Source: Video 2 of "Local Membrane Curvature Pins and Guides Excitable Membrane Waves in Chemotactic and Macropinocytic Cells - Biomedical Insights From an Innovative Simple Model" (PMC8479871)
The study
The authors image the signalling lipid PIP3 over the entire plasma membrane of single Dictyostelium discoideum cells, and ask how cell shape and the edge of the substrate-attached membrane (the contact perimeter) relate to PIP3 dynamics.

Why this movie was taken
It is one of a set of example cells showing basic PIP3 behaviour; which example is inferred from file order only. Starved wild-type AX-2 cells express PH(Akt/PKB)-EGFP, which binds PIP3 (green, brighter where there is more PIP3 reporter at the membrane). Latrunculin A blocks actin polymerization, so the cell does not crawl or protrude; caffeine inhibits cAMP secretion. Spinning-disc confocal stacks were taken every 10 s and the signal placed on a triangular mesh (triangles about 0.3 µm²). The single panel is an equal-area Mollweide map of the whole surface: top of map is top of cell, bottom is the centre of the attached side, and left and right edges are joined. The contact perimeter is not drawn. Clock in minutes, 0 to 28.7; no scale bar.

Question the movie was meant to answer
Where on the membrane is PIP3 signal found, and how does its position change over time, if at all?

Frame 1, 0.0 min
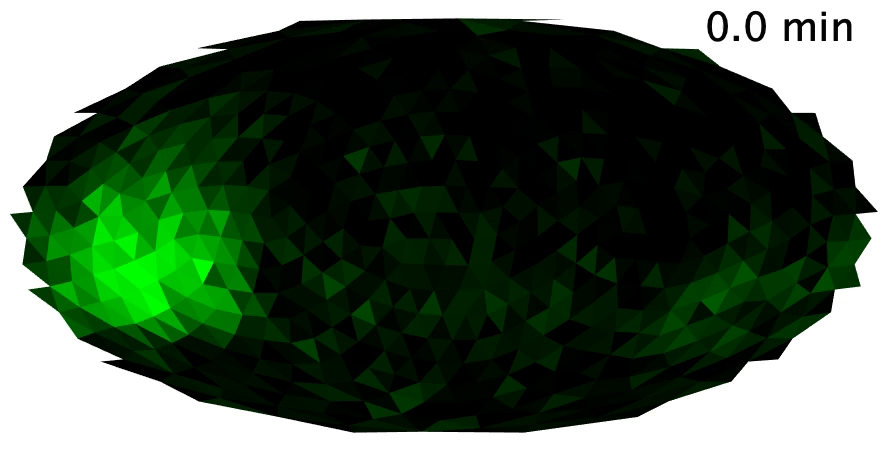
This Dictyostelium cell is holding its PIP3 in one concentrated domain on its flank while the rest of its membrane stays almost empty. PI3K makes PIP3 from PIP2, and PTEN converts it back. In other work on these cells, PTEN is depleted where PIP3 is high, and this mutual exclusion, with positive feedback, lets the membrane split spontaneously into PIP3-rich and PIP3-poor regions, even without chemoattractant. Normally such a region would drive actin assembly and a protrusion. Here latrunculin A removes that output, and caffeine suppresses cAMP signalling, so the experiment asks what the lipid circuit does alone, and whether the attached surface or its edge guides it.

PH(Akt/PKB)-EGFP marks a domain covering roughly a tenth of the surface, centred at or slightly below the cell's equator, strongest inside and fading over several triangles. Its sloping border probably reflects PIP3 diffusing outward while being degraded. The top and the centre of the attached side are nearly bare. Weaker reporter continues around the joined map edges onto the lower flank; this could be the remnant of an earlier position or a region just starting to activate, and one frame cannot say which, nor whether the domain moves.

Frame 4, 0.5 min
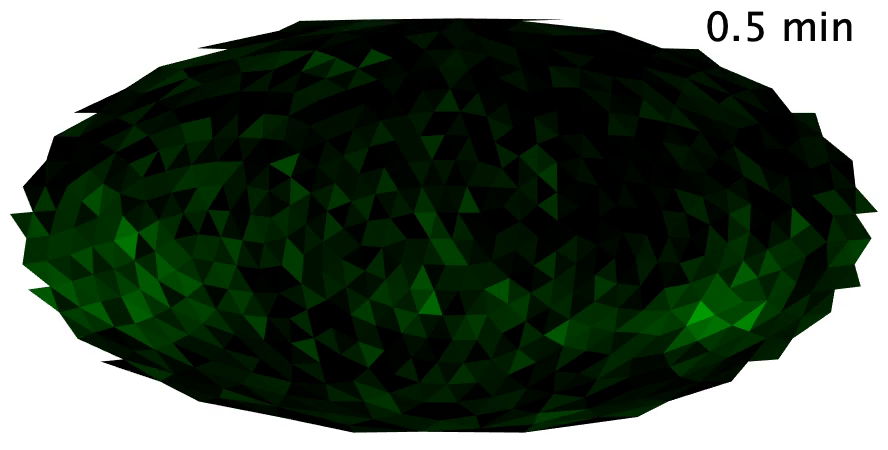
The cell has extinguished its PIP3 domain within about 20 seconds, largely in place. The domain held its size and brightness at 0.2 min, dimmed and lost its upper part first by 0.3 min so that its core sat nearer the attached side, then collapsed almost entirely by 0.5 min. Simple outward spreading would leave a broad, bright halo; only weak, patchy reporter remains, so net degradation probably won. A likely cause is PTEN returning to the membrane as PI3K activity falls, with the positive feedback now running in reverse, although neither enzyme is imaged. The rest of the membrane became slightly brighter as the domain fell, probably probe set free to bind low-level PIP3 elsewhere. Because actin is blocked, this switch-off does not need a retracting protrusion.

Meanwhile, a small patch on the lower flank, roughly a quarter of the way around the cell across the joined edges, has brightened modestly where reporter was already weak. That favours the "starting to activate" reading, but whether it will grow is unclear.

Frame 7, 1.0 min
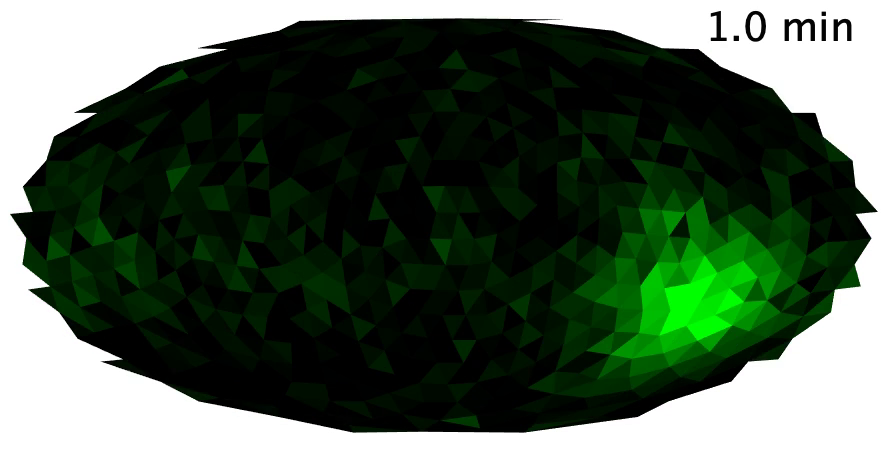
The cell has switched on a new PIP3 domain about 30 seconds after extinguishing the first, at the weak patch on the lower flank, which settles the earlier uncertainty. Activation was not steady. At 0.7 min the reporter rose faintly over a broad area, by 0.8 min it had brightened several-fold, and by 1.0 min it formed a compact, intense core fading upward toward the equator. A slow, diffuse start followed by a steep rise suggests positive feedback past a threshold, probably Ras and PI3K activity rising as PTEN leaves, though none of these is imaged.

The first domain collapsed before this one ignited, so PIP3 appears to have re-formed elsewhere rather than travelled as an intact patch. The old flank dimmed further meanwhile, consistent with competition for a shared component, or simply continued PIP3 degradation and reporter redistribution. The core lies below the equator, sparing the centre of the attached side. It may be near the contact perimeter, but that edge is not drawn.

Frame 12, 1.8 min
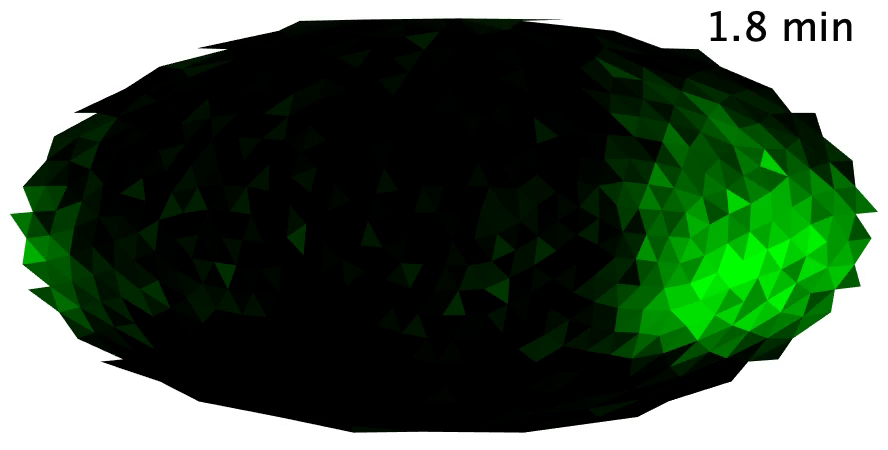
The cell is now spreading its PIP3 domain across the membrane, with one side advancing faster than the other. Until 1.3 min the core mainly lengthened up toward the equator. From 1.5 min the domain broadened quickly, climbing past the equator and crossing the joined map edges by 1.8 min. Its opposite border and its fringe toward the centre of the attached side faded, so the core also shifted around the cell. This looks like a self-propagating front: PIP3 synthesis probably recruits neighbouring membrane while PTEN regains ground behind. Passive diffusion alone should spread more evenly and dilute the signal, yet it stays strong over a larger area. Because actin polymerization is blocked, the movement does not need a protrusion.

The advance heads toward the flank that held the first domain, so any refractory state there may have lifted, though the front has not clearly reached it. The rest of the membrane darkened, probably as the domain drew in reporter, although display scaling could contribute.

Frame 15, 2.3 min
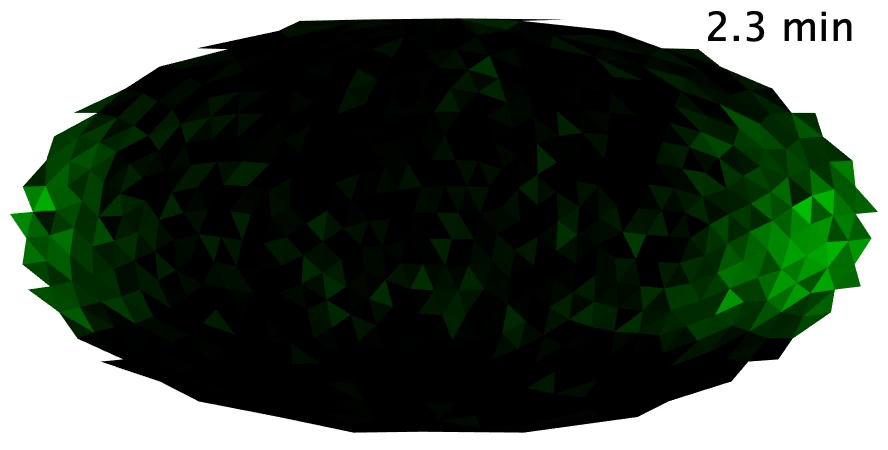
The cell is now clearing PIP3 from the rear of its domain faster than it adds PIP3 at the front, so the domain shifts around the cell while weakening. By 2.0 min the trailing border has already pulled back and the core remains bright. The core then dims at 2.2 min and more sharply by 2.3 min, while the trailing border recedes by roughly a tenth of the circumference. Across the joined map edges, reporter strengthens modestly from 2.0 min, keeping the leading side active. PTEN probably reoccupies the rear as PI3K activity falls there, giving a travelling wave with a recovering back, though neither enzyme is imaged.

Unlike the first domain, which faded largely in place, this one switches off from one side. The domain stays on the flank around and below the equator, sparing both poles. Faint, patchy reporter increases elsewhere, probably probe released from the shrinking domain rather than new PIP3 synthesis. Whether the front will strengthen or die out is still unclear.

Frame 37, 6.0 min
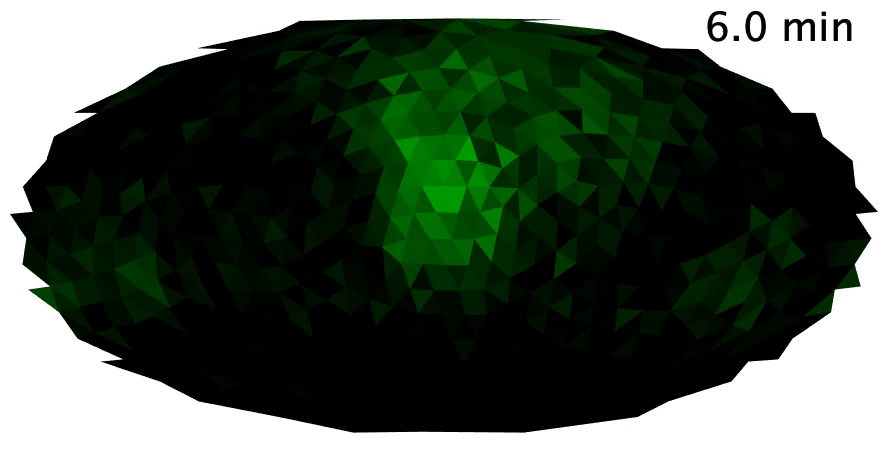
The cell let its second PIP3 domain die out, stayed largely quiet for about two minutes, then switched on a third domain on a flank roughly opposite to where the second ended. The second front did not stop at once: from 2.3 to 2.7 min its weakening remainder crossed the joined map edges and climbed just above the equator, on membrane beside the first domain's site, before fading by 3.0 min. It therefore travelled while failing. The weak reporter left on the old lower flank changed little from 3 to 5 min and had about the brightness seen there at the start of the movie, so it may be a standing patch rather than a remnant. No strong bridge of PIP3 linked the second and third sites, which favours fresh ignition over migration. The long pause fits an excitable circuit recovering until a fluctuation crosses threshold, though recovery itself is not imaged.

Weak reporter gathered above the equator by 5.3 min and strengthened gradually to 6.0 min, without the steep rise of the second domain, reaching only about half its peak. The core now lies at or just above the equator, with weaker signal reaching toward the top and spreading to one side. Ignition this high weakens the idea that domains must start at the contact perimeter, although that edge is not drawn. The centre of the attached side stays bare.

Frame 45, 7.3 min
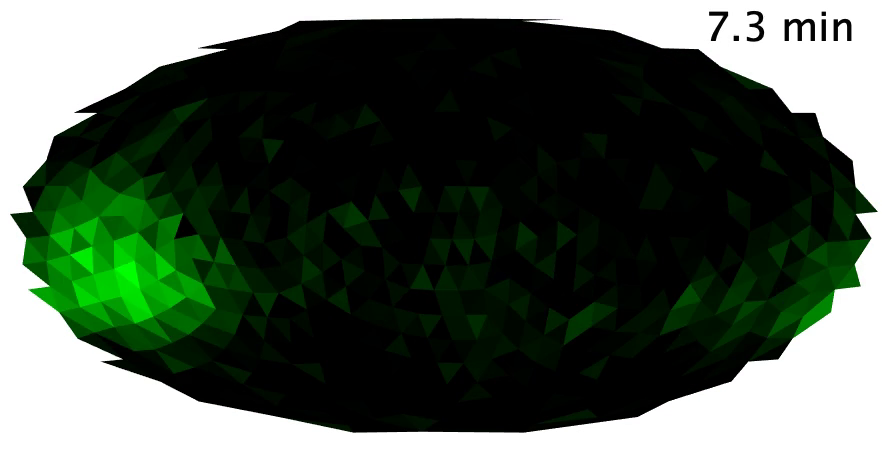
The cell has swapped its third PIP3 domain for a fourth on a distant flank, this time with almost no quiet gap. The third domain first tilted, then lost its lower part by 6.5 min as its remainder shifted around the cell and upward. It faded over the upper membrane by 6.8 min, so it was a short-lived front that failed.

Meanwhile a weak patch below the equator, over a third of the way around the cell, persisted at low level and then rose steeply between 6.8 and 7.2 min. By 7.3 min it was intense and spreading across the joined map edges. No bridge linked the two sites, which again favours local ignition. The strong rise came as the third domain collapsed, as expected if sites compete for a limited pool of Ras/PI3K activators or reporter. It lies almost exactly on the first domain's flank, next to where the second domain's front died out, and this membrane has had more than four minutes to recover; recovery is therefore probably local rather than cell-wide. The core is again below the equator, sparing the attached centre.

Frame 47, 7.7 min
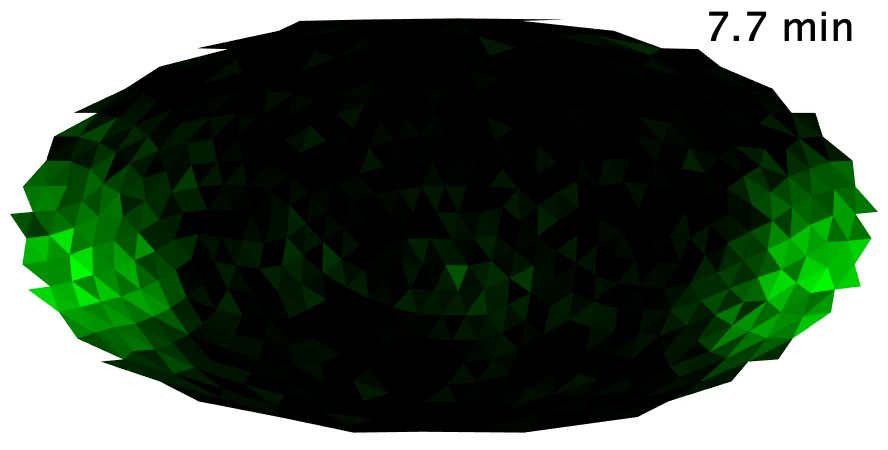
The cell is now driving its fourth PIP3 domain around its flank as a travelling front, and the domain grows as it goes. The apparently separate bright areas are one domain cut by the joined map edges. Across that join, reporter was only weak at 7.3 min, brightened first on the lower flank by 7.5 min, and by 7.7 min was as intense as the original core and had climbed past the equator. The trailing border receded over the same interval, but by less than the front gained, so the centre of the domain moved by about 25 degrees around the cell in about 20 seconds. This is the opposite sense to the second domain's travel, so the direction is not fixed by the cell.

Sustained brightness over a larger area favours new PIP3 synthesis at the leading side, probably through PI3K positive feedback in membrane that already held some PIP3, with PTEN returning behind. Passive spreading should have dimmed it. Separate ignition merging with the core remains possible, but the stepwise advance makes it less likely. The top and attached centre stay nearly bare.

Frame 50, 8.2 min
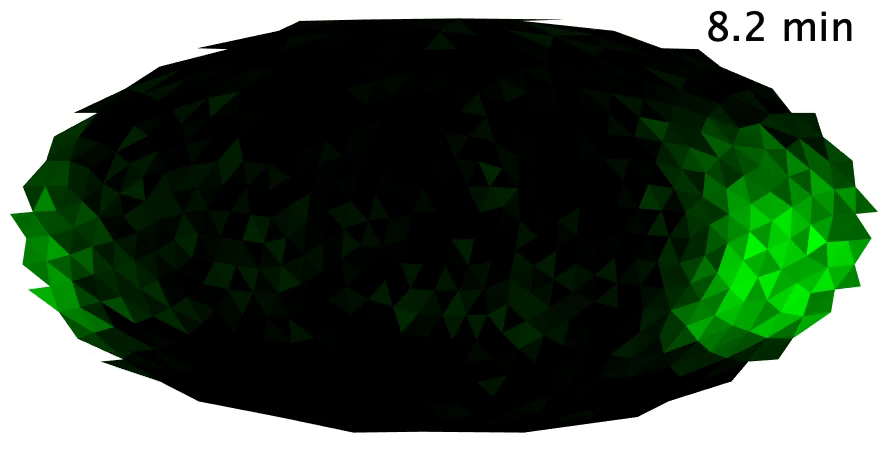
The cell has kept its fourth PIP3 domain travelling the same way around its flank, and the wave has now nearly left the site where it ignited. The rear clears in steps: reporter there narrows by 8.0 min and is only moderate to weak by 8.2 min, while the intense core shifts fully past the joined map edges. The front advances unevenly. Its lower part leads and gains about 25 degrees by 8.0 min before pausing, while the part at and above the equator lags and then catches up, so the sloping leading border becomes steeper and the core widens upward toward the equator.

PI3K feedback probably still outruns PTEN at the front while PTEN reoccupies the rear, though neither enzyme is imaged. The second domain crossed this same stretch of flank in the opposite direction and weakened on the way, so the membrane can carry a front either way, and this front's persistence suggests the membrane ahead was more excitable. Movement around the flank could fit guidance by the contact perimeter, but the core's upward spread means it is not tightly confined there. The attached centre stays nearly bare.

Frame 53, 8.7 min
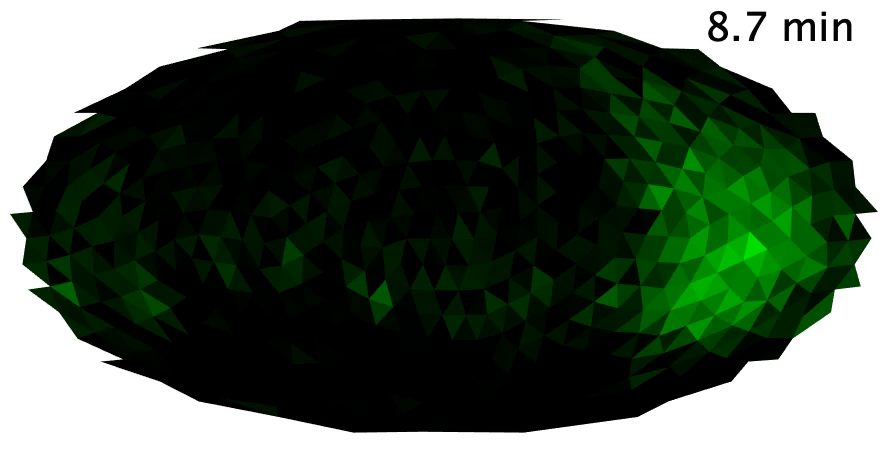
The cell's fourth PIP3 domain is still travelling the same way around the flank, but it is now weakening as it goes. The site where it ignited empties to scattered weak reporter by 8.5 min, and by 8.7 min the membrane just ahead of it, at the joined map edges, is dimming too. The leading side pauses at 8.3 min, then advances modestly by 8.5 min, with a fainter band reaching up toward the top. The core loses brightness over the same period and its leading border becomes more gradual.

The domain now covers about a quarter less membrane than at 7.7 min and is dimmer and softer at the front, because its rear recedes faster than its front advances. This suggests that PI3K feedback is no longer outpacing PTEN, so diffusion and degradation increasingly shape the domain. Slightly more patchy reporter across the rest of the membrane is probably probe released from the domain. The second domain also cleared from its rear while fading, so this front may be about to fail, although its core persists. The upward extension again argues against strict confinement to the contact perimeter; the attached centre remains nearly bare.

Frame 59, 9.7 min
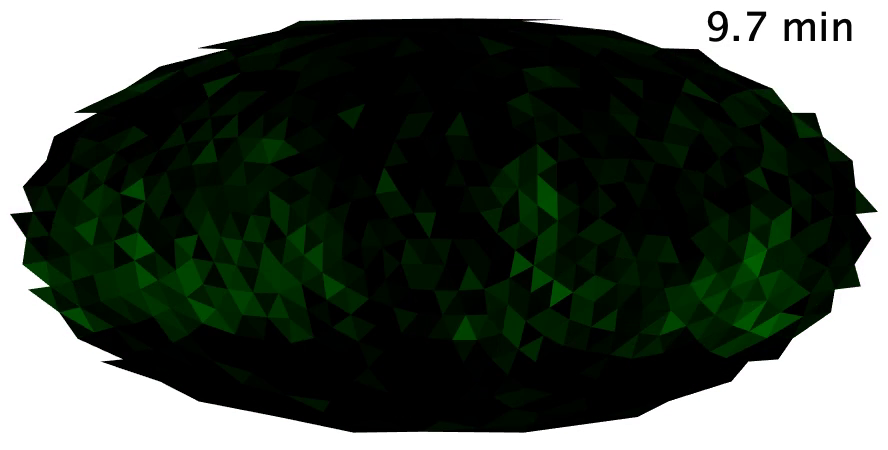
The cell has shut down its fourth PIP3 domain, confirming that the front was failing. The collapse was fast: reporter dropped steeply across the whole domain by 8.8 min, and by 9.0 min the part at and above the equator had nearly gone. Travel gave way to switch-off in place, without a bright patch continuing ahead. Loss across the domain's full width suggests that PI3K feedback failed throughout it and PTEN returned broadly, rather than only from the rear, though neither enzyme is imaged.

Since then the membrane has stayed quiet, with weak, flickering patches around the flanks. The brightest, below the equator where the domain's lower part had been, is probably not a remnant: reporter sat at the same place and level during the quiet phase at 3 to 5 min, before this domain existed. It looks like a standing patch, perhaps membrane that always holds a little PIP3, or a local effect of cell shape on the signal. The attached centre remains darkest, so even low-level signal is mostly excluded there. Unlike the third-to-fourth handover, no strong successor has appeared, so one domain's collapse does not by itself promptly trigger another.

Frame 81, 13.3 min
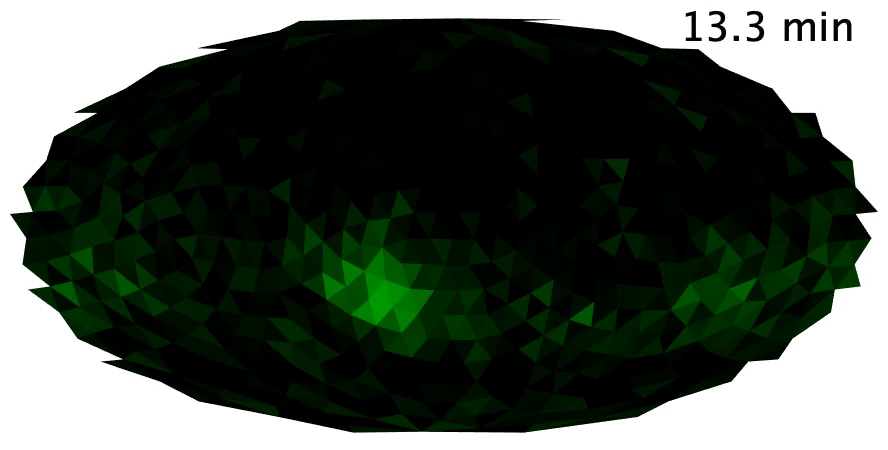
The cell has completed another PIP3 cycle and is now starting a sixth domain below the equator. From about 10.0 to 10.7 min weak reporter covered part of the upper membrane without igniting. By 10.7 to 10.8 min a compact fifth domain had appeared on the lower flank, where reporter had been faint, and by 11.5 min it was intense and several times larger. By 12.0 min it had collapsed to weak patches, so it lived under two minutes. It widened roughly to both sides without a clear shift.

The membrane stayed quiet through 12.7 min; by 13.3 min the new core had appeared nearly a quarter of the way around. That fits an excitable PI3K/PTEN circuit refiring from less recently active membrane, though refractoriness is inferred.

The brighter patch at 9.7 min never grew and stays in place at its weak level, so a weak patch alone predicts ignition poorly. Repeated starts below the equator suggest a bias toward the lower flank, possibly the contact perimeter. Faint reporter reaches the attached side from about 11 min, so exclusion there may not be absolute; but the top dims over the same minutes, and a small vertical offset of the mapped surface could do both.

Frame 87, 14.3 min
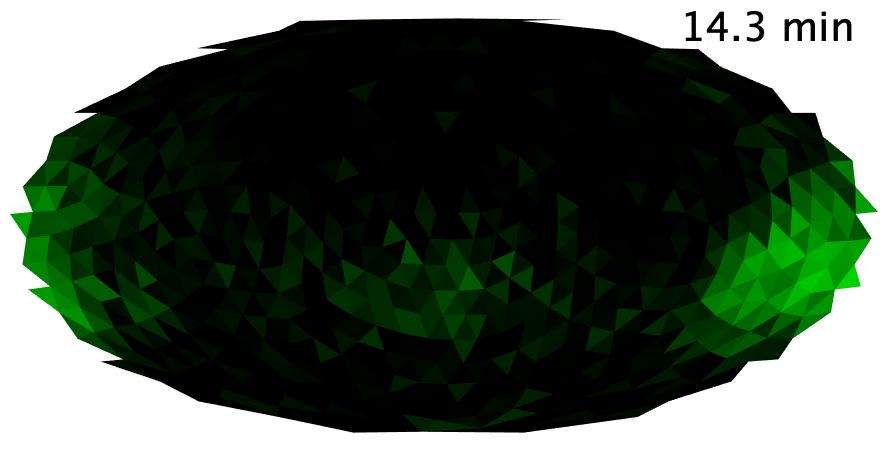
The cell briefly ran two strong PIP3 domains at once, then kept only the newer one. The sixth domain grew until about 13.8 min, spreading across the equator. A seventh then ignited below the equator on the roughly opposite flank, across the joined map edges, and was intense within 10 to 20 seconds. Both were strong at 14.0 min, so one domain does not absolutely prevent another. The sixth then lost its trailing side, shifted slightly around the cell by 14.2 min, and collapsed to weak patches by 14.3 min.

This timing suits competition for reporter or a limited pool of Ras/PI3K activators, but the sixth may simply have reached the end of its own excitable cycle. No bridge joined the two, favouring local ignition over travel.

The seventh now reaches past the equator and is advancing on one side of the join while dimming on the other, probably an early front with PTEN returning behind. The top and attached centre stay nearly bare.

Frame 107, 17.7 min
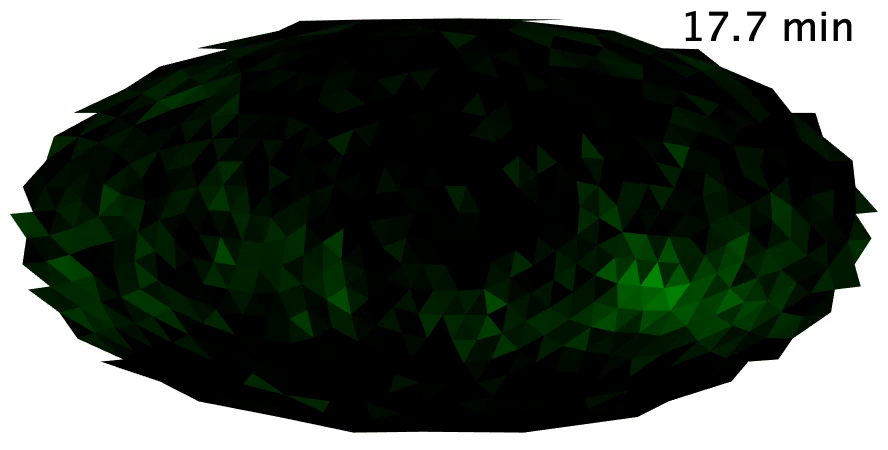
The cell carried its seventh PIP3 domain upward and around the flank until it died, rested for over a minute, and may now be starting an eighth. By 14.8 min the domain had spread above the equator on both sides of the joined map edges, but more dimly. By 15.5 min the side that was brightest at 14.3 min had nearly cleared, leaving a weaker remainder across the join, mostly at and above the equator. The earlier apparent advance therefore did not last, and the side then dimming became the leading one. This suggests a front whose PI3K feedback weakened while PTEN reclaimed its rear.

From 16.0 to 17.2 min, weak PIP3 reporter flickered mainly in a belt around the lower flank, sparing the top and attached centre. By 17.7 min a compact patch had brightened in that belt, beside a weaker patch seen at 17.2 min. This supports a lower-flank bias, probably in excitability, and perhaps related to the undrawn contact perimeter. The patch is still modest, so it may yet fail.

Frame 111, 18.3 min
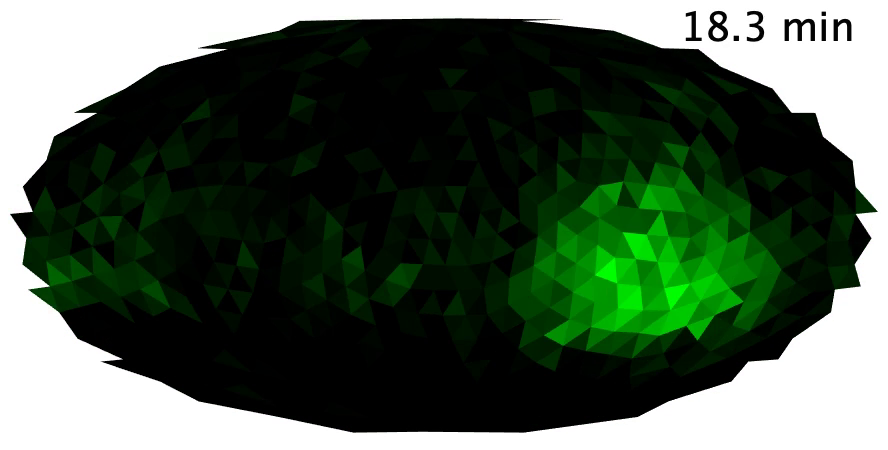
The cell has ignited its eighth PIP3 domain from the modest patch on the lower flank, so that patch did not fail. Reporter brightened in place by 17.8 min and was intense by 18.0 min, strongest along the side nearest the attached surface. Growth then shifted from brightening to spreading: the domain widened to both sides and, by 18.3 min, carried strong signal past the equator, with a weaker fringe above.

The rise in brightness and area together points to new synthesis, probably PI3K feedback recruiting neighbouring membrane as PTEN leaves. Expansion is lopsided, because the border toward the attached centre has barely moved since 18.0 min while the upper border climbed. Something probably makes membrane below that border less excitable, perhaps at the undrawn contact perimeter, but the upward spread shows no matching limit above. Unlike the fourth domain, this one has no clearing rear and is not yet travelling. Parts of the weak lower-flank belt dimmed meanwhile, consistent with reporter being drawn into the domain.

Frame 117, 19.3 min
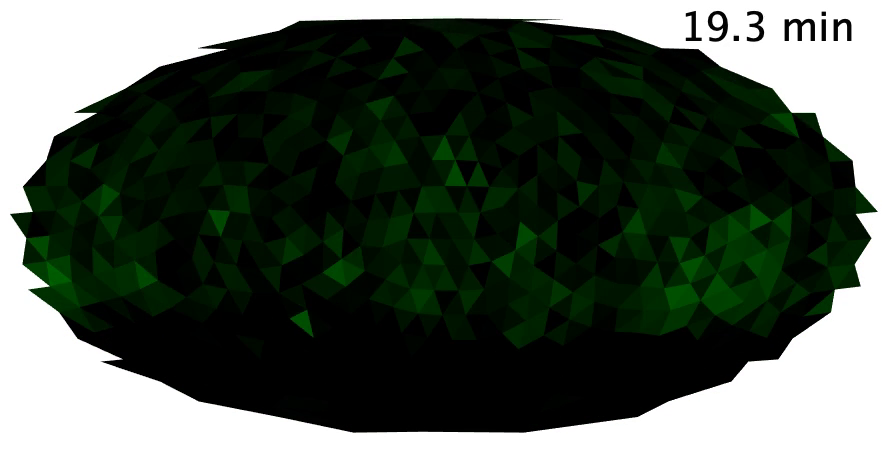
The cell has switched off its eighth PIP3 domain almost in place, about a minute and a half after ignition, without turning it into a travelling wave. The domain stayed strong until 18.7 min, then lost its upper part by 18.8 min and shrank to a band along the lower flank by 19.0 min. That band dimmed sharply by 19.2 min. The weak patch now seen beside the site is mostly not its remnant: it sits further around the cell, where reporter had the same position and nearly the same level in the quiet phases before this domain fired.

The last membrane recruited cleared first, while the ignition side held PIP3 longest. A simple wave should clear its oldest part first, so the lower flank probably sustains PI3K feedback better or resists returning PTEN longer. The third and seventh domains ended higher up, so this is a bias, not a rule.

As the domain collapsed, faint reporter rose across much of the upper membrane and flanks, probably released probe rebinding low-level PIP3. It stops abruptly toward the attached centre, suggesting less PIP3 there. No successor has ignited.

